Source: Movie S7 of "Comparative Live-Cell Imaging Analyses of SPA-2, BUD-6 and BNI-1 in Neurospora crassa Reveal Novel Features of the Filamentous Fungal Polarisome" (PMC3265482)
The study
The authors compare where three putative polarisome proteins (a complex linked to polarized growth in fungi) are found at different developmental stages of this filamentous fungus, using fluorescent fusion proteins and gene deletion mutants.

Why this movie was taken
It belongs to the wounding assays, in which hyphae are physically injured and the septum nearest the severed end is filmed. After injury, a Woronin body plugs the septal pore. The strain expresses SPA-2-GFP, the polarisome scaffold protein, from the ccg-1 promoter. Three panels show the same field: top, FM4-64, a lipophilic dye staining plasma and organelle membranes; middle, SPA-2-GFP; bottom, phase contrast. All are greyscale. The movie is a series of z-stacks joined end to end, so successive frames can differ in focal plane as well as in time. No clock is printed and the frame interval is not stated. A scale bar is drawn without a value; the related figure panel uses 5 µm.

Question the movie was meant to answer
After injury, does the distribution of SPA-2-GFP near the septum change, where and when, and how does it relate to any changes in the hypha?

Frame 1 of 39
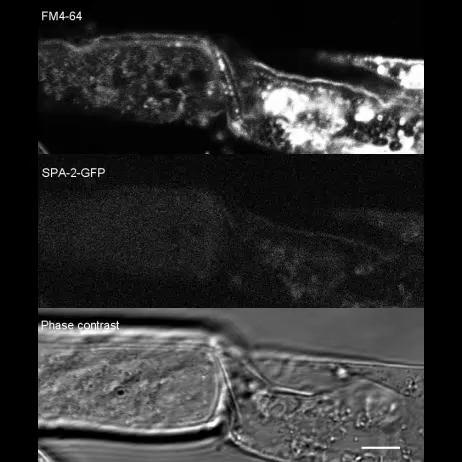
A Neurospora hypha is a tube of turgid compartments divided by septa, whose central pores normally let cytoplasm and organelles flow through. When one compartment is cut, a peroxisome-derived Woronin body plugs the pore, so the neighbour keeps its turgor and can later regrow. SPA-2 is a scaffold that in growing hyphae concentrates at the tip, where it is thought to help organise actin and secretion. The experiment asks whether a sealed septum, normally not a growth site, can recruit it.

The injury has already happened. The compartment on one side of the oblique septum appears dead: its outline has buckled inward, its contents are clumped in phase contrast, and FM4-64 stains its disordered membranes intensely, probably because the dye enters freely through a broken plasma membrane. The other compartment remains plump, with finely granular cytoplasm and only modest dye in small internal membranes, so its septal pore is presumably plugged, although no Woronin body can be identified here. In this survivor SPA-2-GFP is faint and spread through the cytoplasm, without enrichment at the septum: polarity has not visibly been established there. The weak patchy signal in the dead compartment mirrors the brightest FM4-64 and may be bleed-through or autofluorescence.

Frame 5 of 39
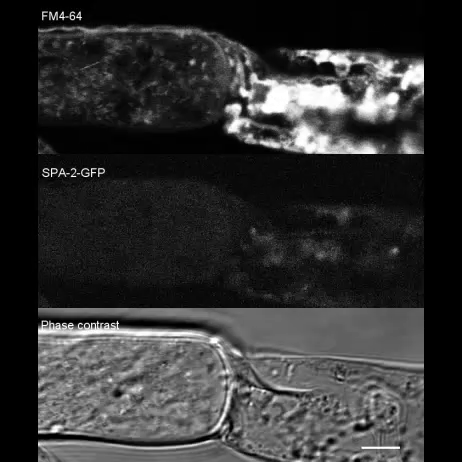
The surviving compartment is holding its turgor against a neighbour that has none. Its sealed end bows toward the dead side, as expected if pressure is no longer balanced across the cross-wall. In phase contrast that convex end is already present at the start and persists; it only becomes deeper and cleaner at the last step, when the dead contents change wholesale because a new focal plane is reached. The straight oblique septum seen in FM4-64 was therefore probably a grazing section through a domed wall, and no bowing event can be timed here.

Before that jump, the survivor's fine FM4-64-stained membranes are almost completely rearranged from one frame to the next, while the dead compartment's contents stay nearly identical. Organelles are moving in the living cytoplasm only.

SPA-2-GFP remains faint and diffuse in the survivor in these planes, with no enrichment at the bowed septum. The dead side's GFP-channel patches brighten alongside its FM4-64, strengthening the case for bleed-through or autofluorescence.

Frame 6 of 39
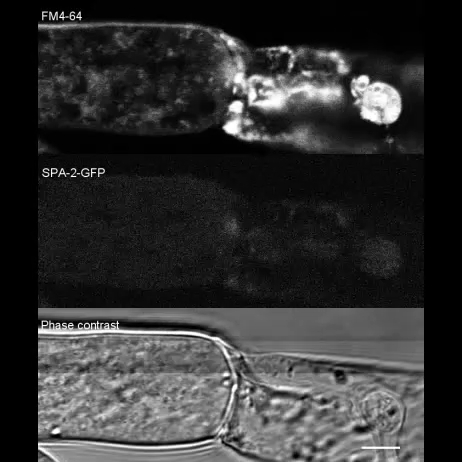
The surviving compartment may now be starting to mark its sealed septum: a small SPA-2-GFP patch appears near the middle of the cross-wall, roughly where the plugged pore should lie, while its cytoplasm stays faint and diffuse. FM4-64 is also bright there, so bleed-through could contribute. However, the rounded, vesicle-filled remnant in the dead compartment stains far more intensely yet gives only a weak haze in the GFP channel, so membrane dye alone explains the septal patch poorly. Small bodies sit against the survivor's face of the septum in phase contrast; they could be Woronin bodies or other organelles, but nothing here identifies them.

The septum still bows toward the dead side, now with a blunter, more angular profile. The remnant was already faintly outlined in phase contrast, so it has mainly come into focus. With the plane evidently shifted, both the SPA-2 patch and the changed septal shape need to persist before either counts as recruitment or outgrowth.

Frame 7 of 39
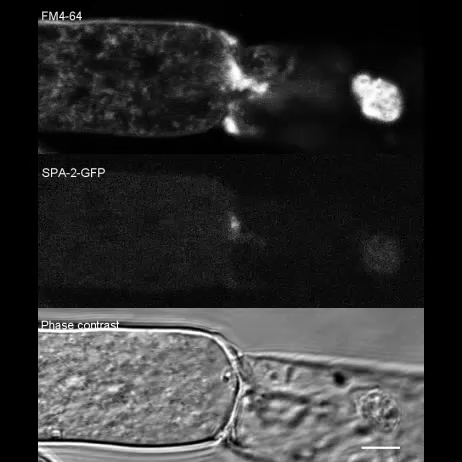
The surviving compartment now looks more convincingly as if it is concentrating SPA-2 at its sealed septum. The SPA-2-GFP patch persists near the middle of the cross-wall and is brighter and more compact, while the rest of the cytoplasm stays faint. Bleed-through is a weaker explanation than before: the dead remnant and the lower septal edge also stain intensely with FM4-64, yet give only haze in the GFP channel. The faint GFP tail along the dye-rich material extending into the dead side may still be bleed-through.

A small refractile body lies against the survivor's face of the septum, beside the patch. It could be a Woronin body at the pore, but its identity is unproven. The nearby FM4-64 accumulation could include delivered vesicles, though much of it may be dead-side debris.

The septum remains bowed, with no distinct outgrowth, so scaffold accumulation appears to precede visible tip growth. Most dead-side membranes fade from view, probably because the plane changed, which could also sharpen the patch.

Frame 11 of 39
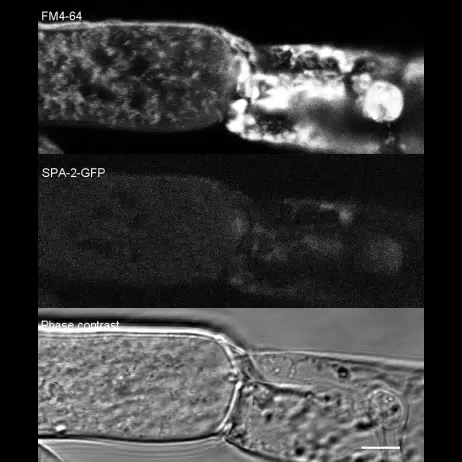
The surviving compartment keeps SPA-2 concentrated in one small region of its sealed septum rather than spreading it along the cross-wall. The SPA-2-GFP patch holds its position next to the small refractile bodies on the survivor's face, sharpening and then blurring as the dead remnant also loses focus. That pattern suits a depth scan through a fixed cluster better than rapid assembly and loss.

The dead compartment's FM4-64-rich contents then reappear all at once, probably because a new stack begins, and the septal SPA-2 signal becomes a faint haze. This is not evidence that the scaffold dispersed. By the same logic, the patch's apparent absence from the first planes and its later brightening may reflect only focal depth, so when it was recruited is not known.

Dead-side GFP-channel patches return with the dye-rich membranes and broadly follow them, as bleed-through or autofluorescence would. The brightest lies on membrane whose dye signal is near the display's ceiling, so the two brightnesses cannot be compared closely. The septum stays bowed without a distinct outgrowth, so any polarity established here has not yet produced visible tip growth.

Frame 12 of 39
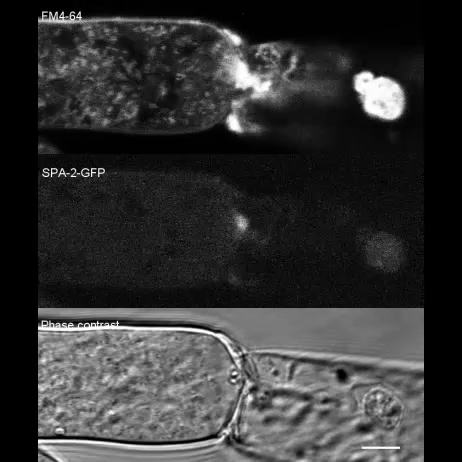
The surviving compartment has kept its SPA-2 cluster at the sealed septum. The compact SPA-2-GFP patch is back at the same site, at the most protruding part of the cross-wall beside the paired refractile bodies, while the cytoplasm stays faint. The dead compartment's extensive peripheral membranes drop out in the same step, so this is most simply a return to the patch's focal plane. That supports my earlier view that the haze was not dispersal. A stable cluster would suit a scaffold anchored near the pore, although the pore itself is not resolved.

FM4-64 is intense around the patch, with a diffuse fringe on the survivor's side. Vesicles or membrane gathering there could contribute, but so could out-of-focus debris. The remnant and lower septal edge are similarly dye-rich yet give only weak GFP-channel signal, again favouring genuine SPA-2 enrichment.

The septum remains bowed and angular without a distinct outgrowth, so the site is marked but not visibly extending.

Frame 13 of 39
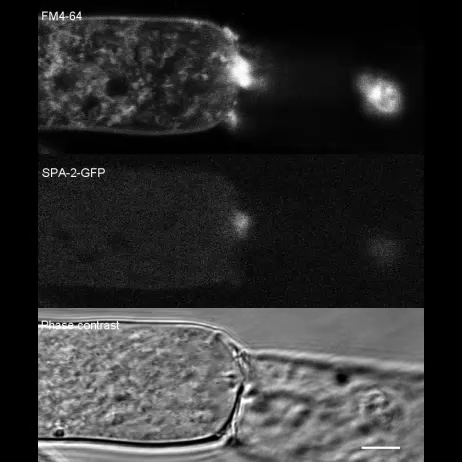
The surviving compartment still holds SPA-2 at one site on its sealed septum. The SPA-2-GFP patch stays at the bulging middle of the cross-wall, only slightly dimmer and broader. The dead remnant blurs in the same step and the refractile bodies and lower septum change contrast in phase, so the softening is probably focal rather than loss of scaffold.

This plane shows better where membrane gathers. The ragged FM4-64 extension into the dead compartment largely disappears, but a compact dye-rich mass remains directly over the SPA-2 patch. That makes local membrane or vesicle accumulation at the septum more plausible, although trapped wound debris is not excluded.

The survivor's internal membranes now resolve as a patchy network around dark, rounded spaces, and the diffuse SPA-2-GFP looks slightly weaker in some of them. They are probably organelles that exclude the protein, perhaps nuclei. No outgrowth has appeared, so the marked site is still not visibly extending.

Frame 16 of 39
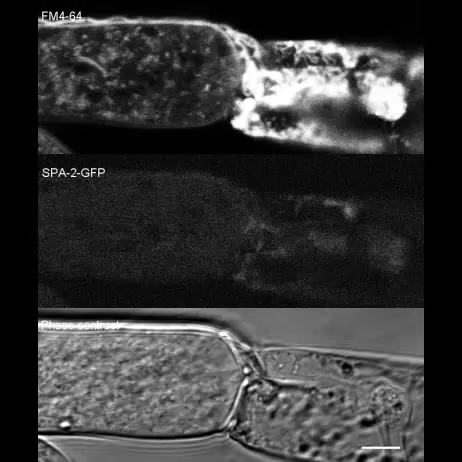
The surviving compartment appears to hold its septal SPA-2 in a cluster confined in depth as well as across the wall. The SPA-2-GFP patch stays in place and fades gradually as the dead compartment's remnant also blurs. At the last step the dead side's membranes and buckled wall suddenly return while the patch gives way to weak, scattered signal. As before, a finished depth scan and the start of another explain this better than disassembly.

Something has moved at the septum itself. In the last plane one bright refractile body lies in the gap between the two septal edges. When this plane was last in view the refractile bodies were still on the survivor's face, about a quarter of a scale bar farther back after drift. The body may be a Woronin body seated in or pushed into the pore, but nothing identifies it. The shift suggests that the centre of the septum is starting to yield toward the dead side, although no lobe beyond it is clear yet.

The survivor still looks alive: it stays plump, and one of its FM4-64-stained membranes appears as a curved thread, probably a tubular vacuole or another elongated organelle. Across the septum, GFP-channel signal again broadly follows the dye-rich membranes, so it says little about SPA-2.

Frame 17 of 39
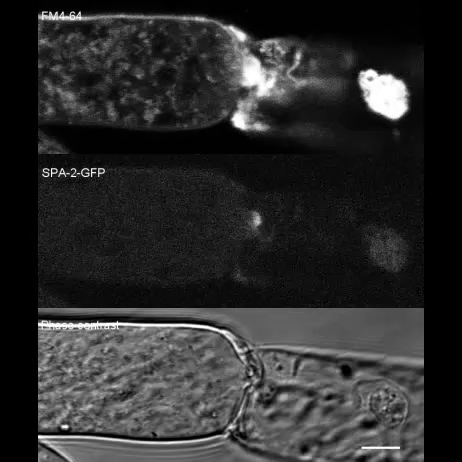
The surviving compartment is beginning to push its marked site out: the first small bulge has formed, and SPA-2 has moved forward with it. When the same plane was last in view, the SPA-2-GFP patch lay at the septum. It now sits about a quarter of a scale bar farther toward the dead compartment, well beyond the drift of the septum's edges and of the dead hypha's contents. Its sudden return in this step, as the dead side's extensive membranes drop out, is mainly a change of plane, but the advance is not.

The patch is compact and slightly crescent-like, brightest on its dead-facing side with a faint haze behind it toward the survivor. That suits a scaffold held in a cortical cap just under the protruding wall. Phase contrast agrees: between the two septal edges a thin rounded contour curves into the dead side, and the small refractile bodies that earlier lay on the survivor's face are now inside it. If they are Woronin bodies, the plug is being carried forward rather than left in the pore; that remains a guess.

FM4-64 is also intense over the bulge, yet the dead remnant, at least as dye-rich, gives only a dim GFP-channel haze, so bleed-through remains a poor explanation for the cap.

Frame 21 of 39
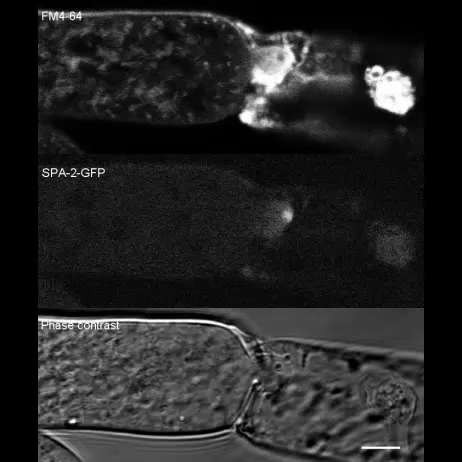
The surviving compartment has enlarged its small septal bulge into a clear outgrowth. A rounded FM4-64-stained lobe projects through the middle of the cross-wall into the dead compartment, with SPA-2-GFP concentrated at its leading edge. After drift is allowed for, the cap has advanced by more than half a scale bar and nearly reaches a dead-side membrane thread that earlier lay well ahead of it.

While the plane barely changes, the lobe rounds up and its cap creeps forward slightly; it then lengthens abruptly as a new stack probably begins. Time missed between stacks could make growth look sudden.

Faint GFP behind the cap suggests that the survivor's cytoplasm fills the lobe, and the paired refractile bodies now lie inside it, beyond the septum. Turgor probably supplies the force while SPA-2 helps focus actin and secretion at the apex, as in ordinary tips, though neither process is visible. The septum's two edges now end with a gap between them of roughly a fifth to a quarter of the hypha's width. The central wall has therefore been displaced or remodelled over a broad area; whether this started at the pore is unresolved.

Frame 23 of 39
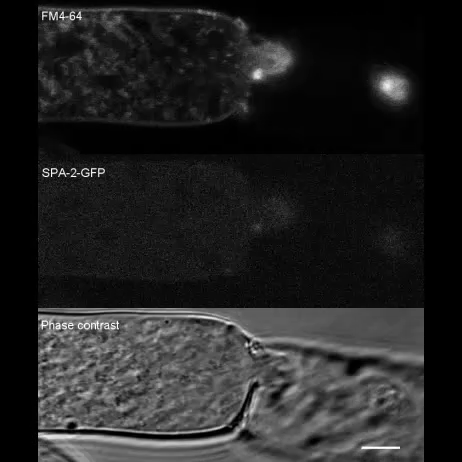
The surviving compartment now has a dome-shaped outgrowth with its own polarity, and SPA-2 lines the inside of its advancing end. A deeper optical section first shows SPA-2-GFP as a crescent, brightest at the apex and tapering along one flank. The lobe and dead remnant then blur together and SPA-2 fades to a haze, so this is probably the edge of the cap in depth rather than disassembly. The front does not measurably advance, as expected if these planes belong to one stack.

In phase contrast, a thin rounded boundary bulges between the remaining septal edges, and granular cytoplasm seems to run into it, which favours a living bud over attached debris. FM4-64 fills the lobe more strongly than the cytoplasm behind, perhaps because secretory vesicles and other membranes are concentrated there. A small body inside excludes the dye; it could be a displaced Woronin body or a vacuole. The faint GFP spot at the lobe's base matches an FM4-64-bright spot and may be bleed-through.

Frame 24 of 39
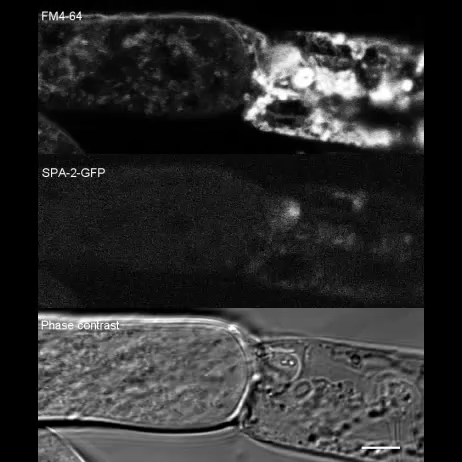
The surviving compartment's outgrowth keeps its polarity into what is probably a new depth scan. SPA-2-GFP again forms a bright spot at the lobe's leading edge, trailing a haze toward the septum, so its fade in the previous frame was focal rather than disassembly. The dead compartment's membranes return in the same step. Earlier planes showing those membranes had only weak, scattered septal signal, so the lobe has probably expanded in depth as well as length. The front lies slightly farther forward, but the field also shifts, so new extension is unproven.

Phase contrast now gives the lobe a smooth, rounded boundary enclosing two small refractile bodies, possibly the pair seen earlier at the septum and carried inside. Behind it, the septum looks like a continuous dome in this plane, so the lobe probably joins the survivor through a local opening at another depth.

An adjacent dead-side vesicle stains more intensely with FM4-64 yet shows little GFP, again arguing against bleed-through.

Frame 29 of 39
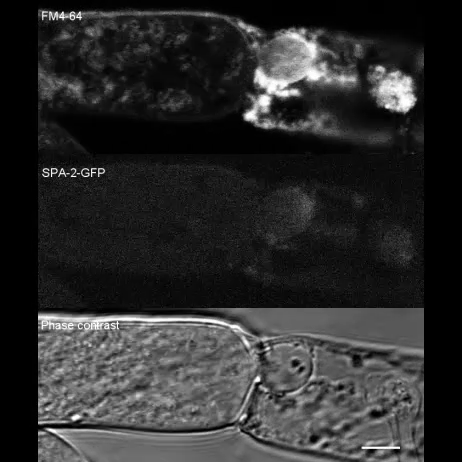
The surviving compartment's outgrowth is still enlarging into the dead hypha while SPA-2 marks its leading side. In planes that match closely, the lobe's front advances steadily along with the SPA-2-GFP cap while the dead-side landmarks stay put. A dye-rich vesicle touching the front shifts forward almost as far, as if pushed. Part of the later widening is optical, since the plane then moves toward the lobe's full, nearly circular outline.

SPA-2 first forms a tight apical patch with a cytoplasmic haze behind, then a broad, faint rim along the front. Refocusing away from the apex explains this best, though spreading of the cap or bleaching could contribute. In earlier scans the patch was strongest when the clustered dead remnant was sharp, whereas here it is strongest before that plane, so the cap's centre has probably shifted in depth as the bud grew.

In phase, the septum's two sides stop short of each other against the lobe, leaving an indistinct stretch of roughly a quarter of the hypha's width between them. That suggests a broad opening rather than a bud squeezed through a fine pore. Two small bodies remain inside, still unidentified.

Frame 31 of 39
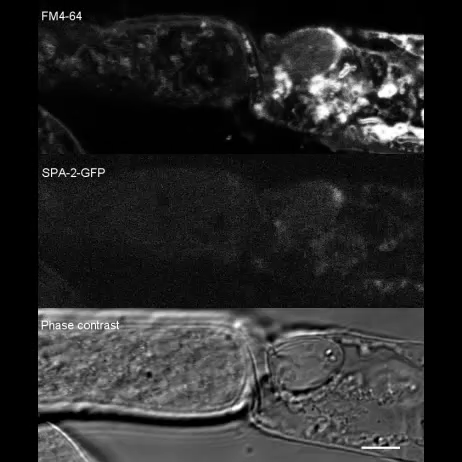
The surviving compartment's bud is lengthening into the dead hypha and keeps its growth machinery focused at one corner of the front. At first SPA-2-GFP is only a broad haze within the rounded lobe. The dead compartment's membranes then return, probably with a new scan, and the lobe appears as a longer oval with a compact SPA-2 cap at its leading edge. The front has moved at least three times as far as the septum and dead-side membranes drifted, a net gain of about half a scale bar, so it has probably extended, with time missed between scans making it look abrupt. The cap's return makes lasting dispersal or bleaching unlikely.

The cap sits off-centre toward the hypha's side wall, and the oval tilts that way, so SPA-2 may be marking the growth direction. FM4-64 also peaks there, perhaps from secretory vesicles, but far brighter dead membranes give weaker GFP signal. The two refractile bodies advance with the front. The septum looks separate from the lobe here, so their connection probably lies at another depth.

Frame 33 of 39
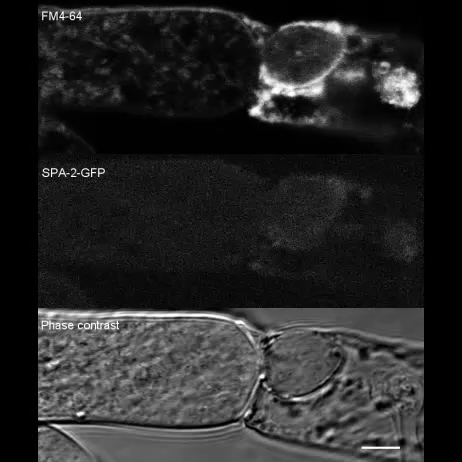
The surviving compartment's bud keeps its off-centre polarity, with little resolvable extension. SPA-2-GFP first remains a compact patch at the same leading corner, with a haze through the lobe behind it, then fades to a faint front rim as the rounded dead remnant comes into focus. As in the previous scan, the cap probably lies at a different depth from this plane, so the fade is not good evidence of disassembly.

The later plane shows the bud's nearly full oval outline. FM4-64 marks a continuous edge around a more uniform, only modestly stained interior, consistent with a membrane-bounded living outgrowth. Dye-rich material packs along its lower flank, probably dead membranes pressed against it, yet SPA-2-GFP does not follow that staining.

In phase, granular cytoplasm fills the lobe and small dark bodies remain near its leading corner. The bud's base now abuts the septum closely, which fits a local connection better than the apparent separation earlier, though no open neck is resolved.

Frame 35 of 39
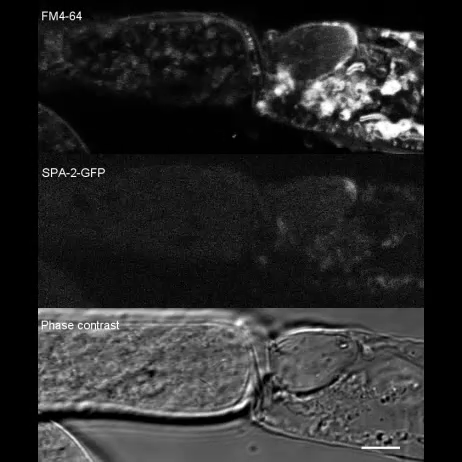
The surviving compartment now shows how it feeds its bud: their cytoplasms appear to join through a gap in the septum. In the deeper plane, the two septal edges end at the bud's flanks in phase contrast about a quarter of the hypha's width apart, granular cytoplasm seems to run between them, and FM4-64 marks no distinct membrane across the opening. This supports regrowth through the central region of the septum. The opening is too wide to be an unchanged pore, so the pore widened or the surrounding wall was remodelled; which of these happened is unclear. The continuous septum in the later plane is compatible with such an opening at another depth.

SPA-2-GFP is only a diffuse haze in the bud at the opening's depth. When the dead compartment's membranes return, probably with a new scan, it forms a thin crescent inside the leading corner. The cap has thus persisted off-centre, where FM4-64 also peaks, perhaps from secretory vesicles; brighter dead membranes again give weaker GFP signal. This plane closely matches the one in which the oval bud first appeared. Between those two views the cap has advanced about a quarter of a scale bar more than the septum and dead membranes drifted, so the bud has extended.

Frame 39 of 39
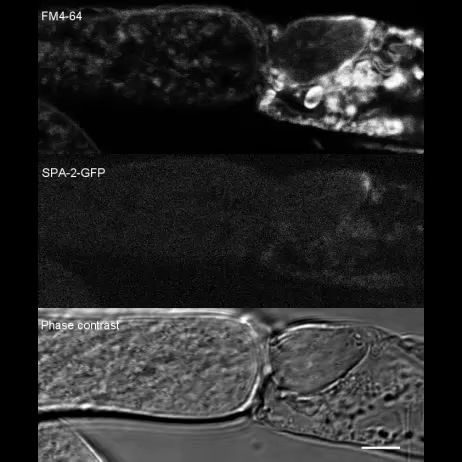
The surviving compartment's bud is now extending steadily as a tip, and SPA-2 travels with it. Dead-side membranes stay in view throughout, so refocusing misleads less here. The bud's front advances a little in every frame, while the septum and dead-side wall drift far less. The earlier sudden lengthening therefore probably reflects missed time.

The rounded lobe tapers toward its leading corner, beside the old hypha's side wall, where SPA-2-GFP remains a narrow crescent. No patch is left at the septum, so the scaffold appears to follow the growing apex rather than mark the plugged pore permanently. Tapering under a confined cap suggests a shift from swelling to focused tip growth, probably driven by turgor and local secretion, though the dead wall may also steer it. Dead membranes ahead fold as the front approaches, probably compressed by it.

The refractile bodies keep pace with the tip. The faint GFP spot beyond it coincides with a dye-rich dead-side vesicle and may be bleed-through.

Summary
The severed compartment is already dead at frame 1: its wall has buckled and its disordered membranes stain heavily with FM4-64 and do not move. Its neighbour survives, presumably because a Woronin body plugs the septal pore, although the plug is never identified. SPA-2-GFP looks diffuse in the survivor in the first planes, and its sealed end bows toward the dead side from the start, as expected if only one side keeps turgor. A SPA-2 patch appears at mid-septum in frames 6–7 and returns at the same site in frame 12. By frame 17 a small bulge has formed, with the patch about a quarter of a scale bar farther forward, and by frame 21 a rounded bud projects into the dead hypha with SPA-2 at its front. The bud becomes nearly circular by frame 29, lengthens around frame 31, and by frame 39 is an oval tapering to a SPA-2-capped corner, extending steadily over the last frames. Turgor probably drives this, with SPA-2 helping to focus actin and secretion; neither was visible. No clock is given, and joined z-stacks make rates unmeasurable and some SPA-2 fading focal.

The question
Yes: SPA-2-GFP changes from diffuse (frame 1) to a patch at the middle of the septum nearest the injury (frames 6–7, 12), then to a cap that leaves the septum with the bud (frames 17–24, 31–39). The patch is seen before any clear outgrowth, and the cap then stays at the advancing front, so recruitment marks where the survivor regrows. Comparing frames 12 and 17, which share a focal plane, places the first clear bulge between them, after the patch was present. When the patch itself was recruited is uncertain, because the early planes may have missed it. In other work on injured Neurospora, endocytic actin patches likewise gather at the plugged septum before a new tip emerges there and grows inside the old hypha [PMC12387980]. Bleed-through is unlikely to explain the cap, because FM4-64 structures at least as bright give weaker GFP-channel signal. The movie does not show that SPA-2 is required.

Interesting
First, the bud swells almost as a sphere (frame 29), then tapers under an off-centre cap (frame 39). Polarity may tighten after an initial swelling phase, or the old wall may steer growth. The shape change is fairly certain, its cause is not. Time-stamped volumes in wild type and spa-2 deletion hyphae, with an actin or secretory-vesicle marker, would test this.

Second, two small refractile bodies lie on the survivor's face of the septum (frames 8–12). A similar body then sits in the septal gap (frame 16), bodies lie inside the first bulge (frame 17), and a pair moves with the bud's front (frames 21–39). They could be Woronin bodies carried out of the pore, which would suggest how the plug clears. Their identity is a guess; co-imaging a fluorescent HEX-1, the Woronin body core protein, would settle it.

Third, the bud does not seem to squeeze through a fine pore: the septal edges stand about a quarter of the hypha's width apart at its base (frames 23, 34), with no membrane visible across the gap in frame 34. The wall around the pore may be softened, digested or torn. The gap is fairly certain, its cause is not; a labelled chitin or glucan stain, imaged in timed volumes, would show whether wall is removed, stretched or broken there.

